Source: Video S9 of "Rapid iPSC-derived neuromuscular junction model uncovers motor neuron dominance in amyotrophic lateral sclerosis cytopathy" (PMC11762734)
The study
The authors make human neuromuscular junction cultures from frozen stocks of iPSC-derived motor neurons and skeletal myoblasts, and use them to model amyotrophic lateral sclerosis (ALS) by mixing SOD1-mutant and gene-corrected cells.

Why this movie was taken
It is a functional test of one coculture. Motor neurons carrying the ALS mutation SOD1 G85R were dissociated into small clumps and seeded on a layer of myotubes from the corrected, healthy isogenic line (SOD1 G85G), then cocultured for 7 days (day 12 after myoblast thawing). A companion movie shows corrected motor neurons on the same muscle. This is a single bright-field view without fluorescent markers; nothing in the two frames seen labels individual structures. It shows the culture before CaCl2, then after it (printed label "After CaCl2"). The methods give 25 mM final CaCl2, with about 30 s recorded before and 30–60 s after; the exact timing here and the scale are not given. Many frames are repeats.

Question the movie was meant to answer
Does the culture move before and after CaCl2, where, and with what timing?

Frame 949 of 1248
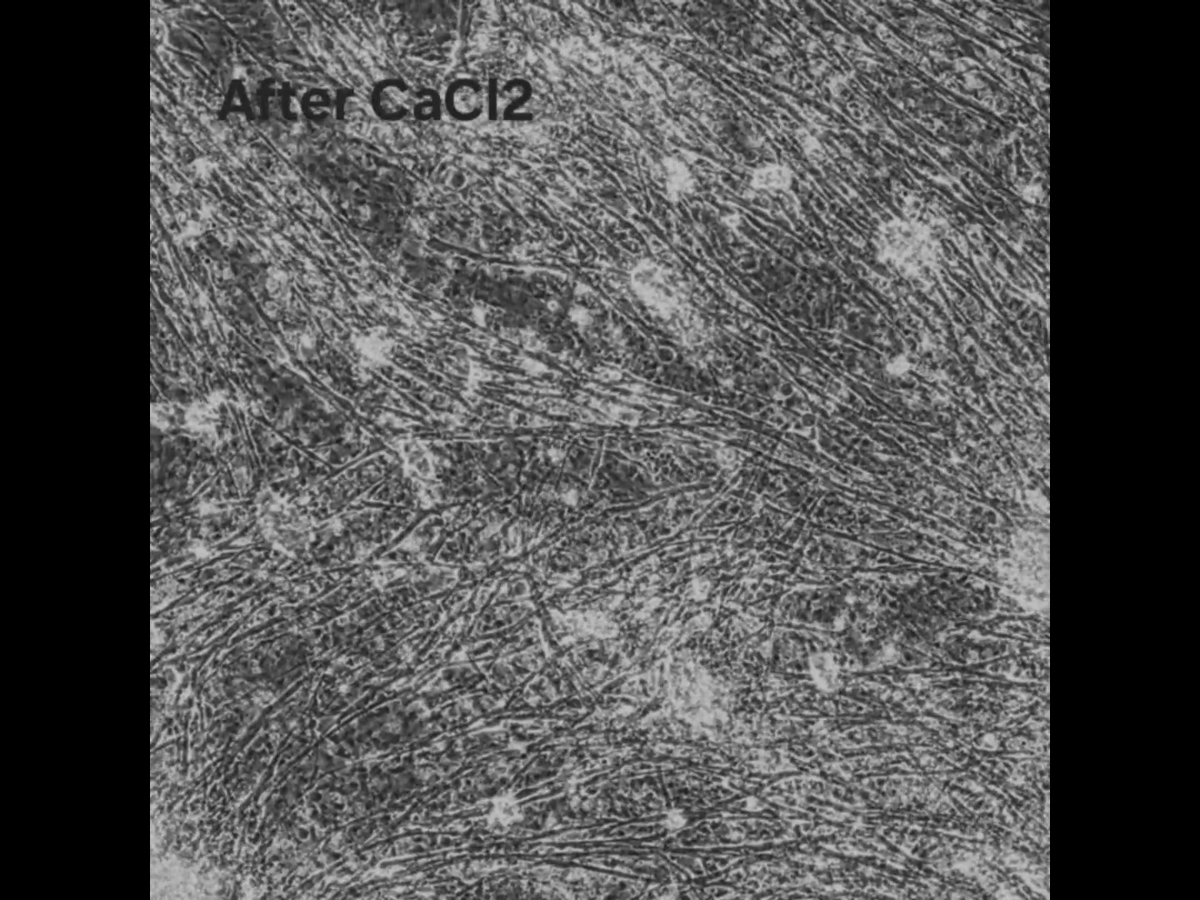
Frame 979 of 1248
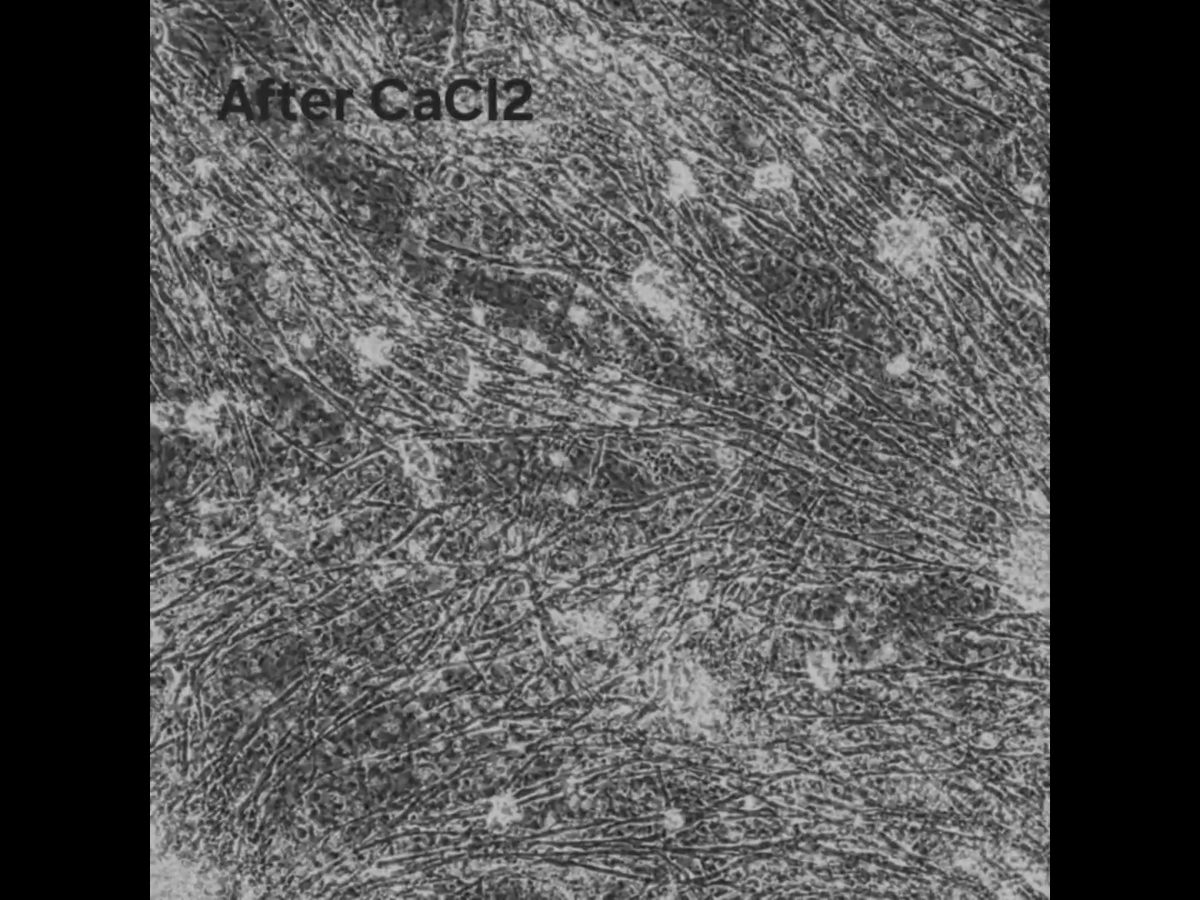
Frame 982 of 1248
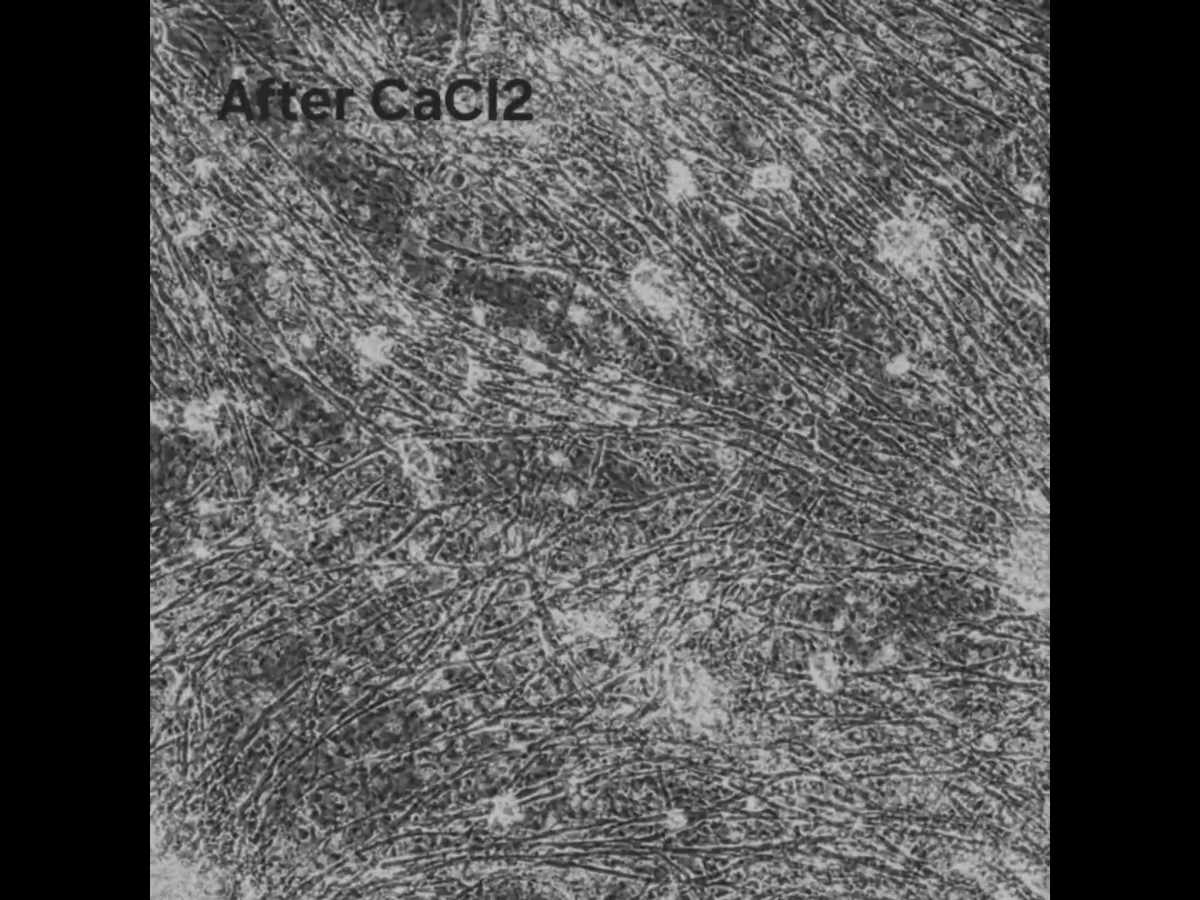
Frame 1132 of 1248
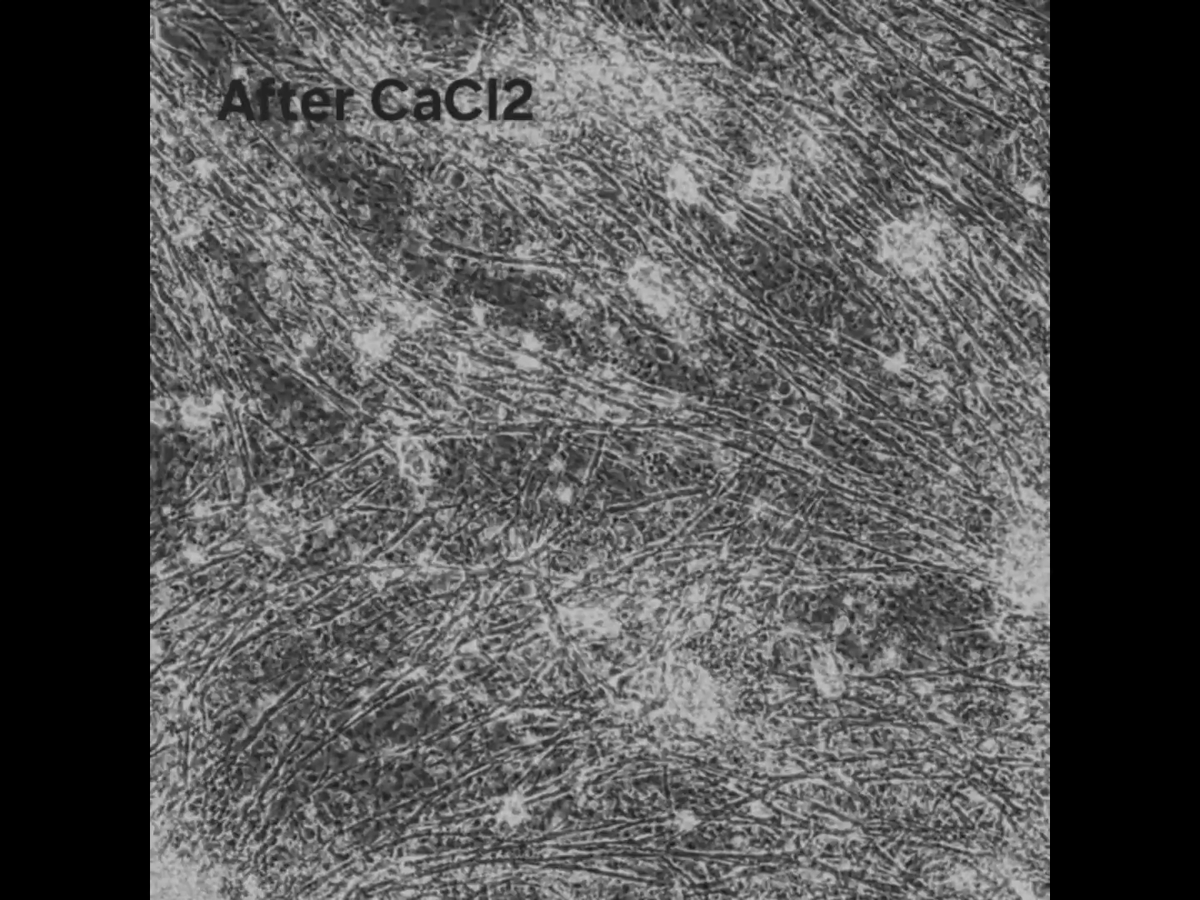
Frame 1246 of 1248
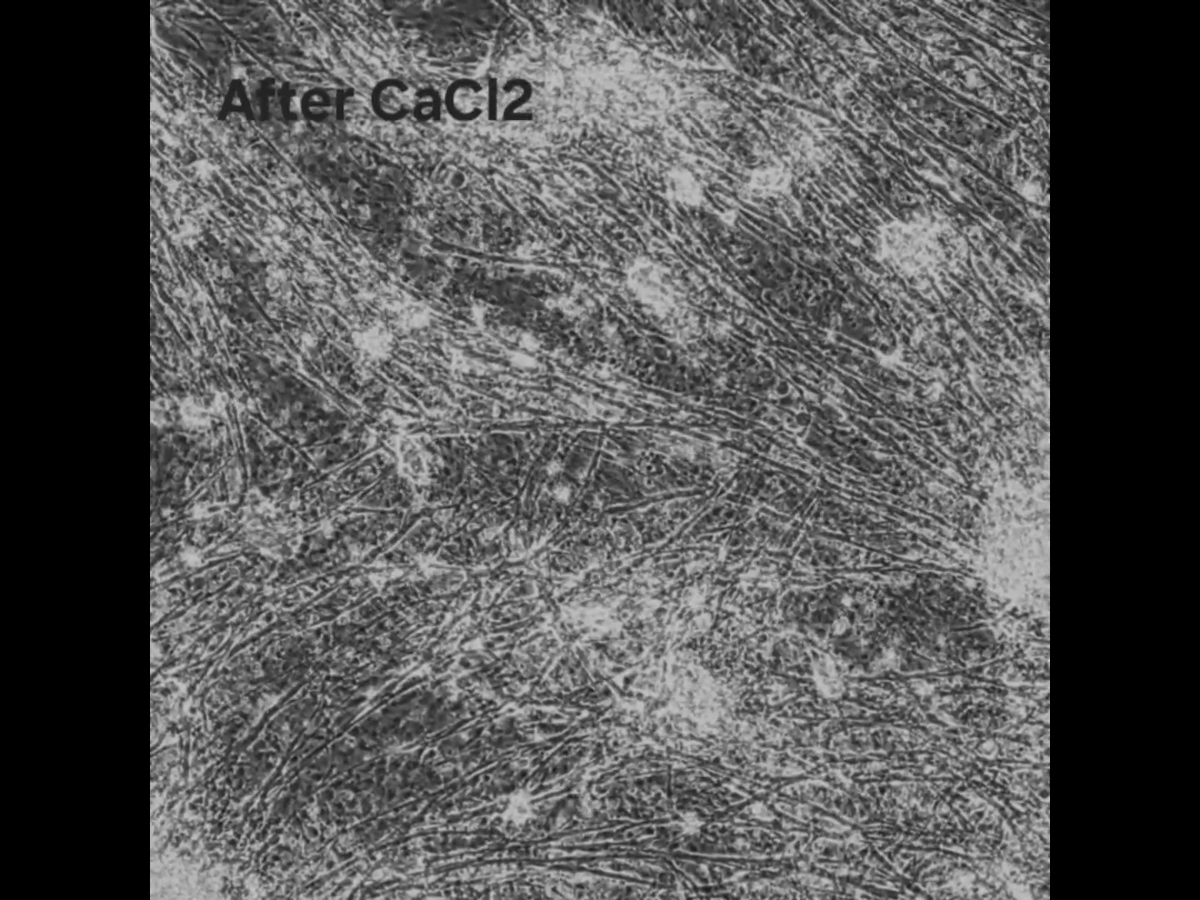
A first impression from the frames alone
Rhythmic pulls stop relaxing and ratchet into a progressive contracture. Seen: after the 919 contraction the sheet gives back about a quarter to a third of its shortening by 979. Later pulls, beginning near 1018, 1057, 1087, 1117, 1150, 1186 and 1219, give back very little. Net shortening builds to about 1% of the field, and about twice that near some margins. Known: incomplete relaxation means calcium is not cleared, or activation returns too soon. Inference: 25 mM calcium may overload clearance in the corrected myotubes, or repeated input may outpace it. The probable corrected-neuron companion (S8) relaxes more fully, so loss of relaxation, and not presence or absence of beating, could be the useful readout. With one field each and unknown speed, this is a lead only.

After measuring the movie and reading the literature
Calcium makes muscle pulls pile up
After calcium was added to one culture with ALS motor neurons, the muscle kept most of each pull when the next began, but healthy control cultures also creep and one tears, so an ALS effect is not shown.

The movement is real, but its cause is untested and a link to the mutation is not shown. Timestamps, calcium imaging, washout, curare during the build-up and replicate fields are all missing.

Seen: in one field with G85R neurons (S9) the muscle layer is almost still from frame 560 to 865, then makes nine field-wide pulls. The first gives back 24% of its movement; the next eight give back 0-11%, and seven of those eight no more than 6%. Displacement climbs to a median of 7.5 pixels, under 1% of the field. The measure can see relaxation: four of four isolated pulls in S1, without added calcium, return 80-85%. Two details of the first reading fail. Movement is not larger at the margins, and it is mostly sliding and gathering, since fitted area falls only about 0.6%.

Part of the effect is timing. The 916 pull has returned nothing 36 frames after its start, and most later pulls are followed by another within that time. So relaxation need not worsen as the train goes on. Timing is not the whole account. Even a 63-frame gap in S9 returns only 24%, far below S1, and the first gap in S8, 50 frames long, returns nothing. In S8 the interval does not predict the return at all. Sustained activation in 25 mM calcium, or yielding of the layer, must be added, and these movies cannot separate the two. S1 is younger and of unknown rate, so it is not a matched control.

The healthy movies speak against a mutation effect. S8, with corrected neurons, also builds up net movement, and three of its first five pulls return nothing. Healthy D90D coculture (S12) tears, with holes growing to 9.6% of the field. D90A coculture (S13) hardly moves. One contrast remains: late S8 pulls return 30-75% and late S9 pulls do not. At matched 36-40 frame gaps it is 3, 6, 11% against 0-75% (p 0.12), from one field each, and the pulls in a field are not independent.

The source paper counts contractions and calls S9 delayed and unclear. Fig. 6K already plots rising, lasting intensity in both cultures, and Fig. 3H shows rising baselines in cocultures; I found no discussion of either. The nearest opened work, on iPSC-derived muscle, shows summation and suggests detachment. What is left as new is only the per-pull measure in these calcium-treated cocultures, and a weak lead that corrected cultures recover relaxation.

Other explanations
1) Calcium-evoked sustained contracture of muscle as the main cause (about 20%). For: poor return in S9 even after 63 frames, good return in S1 without CaCl2 (4 of 4). Against: no calcium imaging; late S8 pulls relax in the same stated dose; muscle alone shows no comparable rhythmic climb at 10-50 mM in Fig. 3H.
2) Detachment, slippage or plastic gathering as the main cause (about 13%). For: in healthy S12 permanent holes grow from 0.03% to 9.6% of the field (one movie). Against: no holes seen in S9.
3) G85R-specific failure of relaxation (about 5%). For: late S8 pulls relax, late S9 pulls do not. Against: build-up in 2 of 2 healthy CaCl2 movies, similar early pulls in S8, p 0.12 at matched gaps, pulls within a field not independent, one field each.
4) Drift, focus or encoding artefact (about 2%). Against: opposing coherent motion and 0.26 px still drift. Missing frames near 961-985 remain a local caution.

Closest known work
Nearest, opened in passages: PMC5760720. Human iPSC-derived muscle shows twitch-to-tetanus summation with rising stimulation rate, and detachment of large contracting myotubes is suggested. Same principles; electrical stimulation, no neurons, no raised calcium. Left as new: per-pull give-back measured in CaCl2-treated neuron-muscle coculture.
PMC11762734 (source, opened in passages): same movies; rate only, baseline shift plotted but not discussed.
PMC9973451 (opened in passages): SOD1-mutant neurons reduce muscle contraction in human 3D coculture; no ratchet in passages read.
Not opened, search openings only: PMC11047953 (forceful contraction can detach iPSC-derived muscle); PMC5358005 (summation depends on twitch duration).
Six searches found no report of this per-pull measure; that is a limited search.

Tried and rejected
Pure summation, my first reading: weakened by the 63-frame gap in S9, the first gap in S8, no interval effect in S8, and S1. Single early reference: loses patches. Global principal component alone: favours net drift, so each pull was scored on its own direction. Margin gradient: not significant. Placing frames on the seconds axis of Fig. 6K: no single rate fitted in my working, so no times are claimed. S12 per-pull scoring: only 9 of 100 patches trackable throughout. First S1 attempt failed with an error and was rerun.

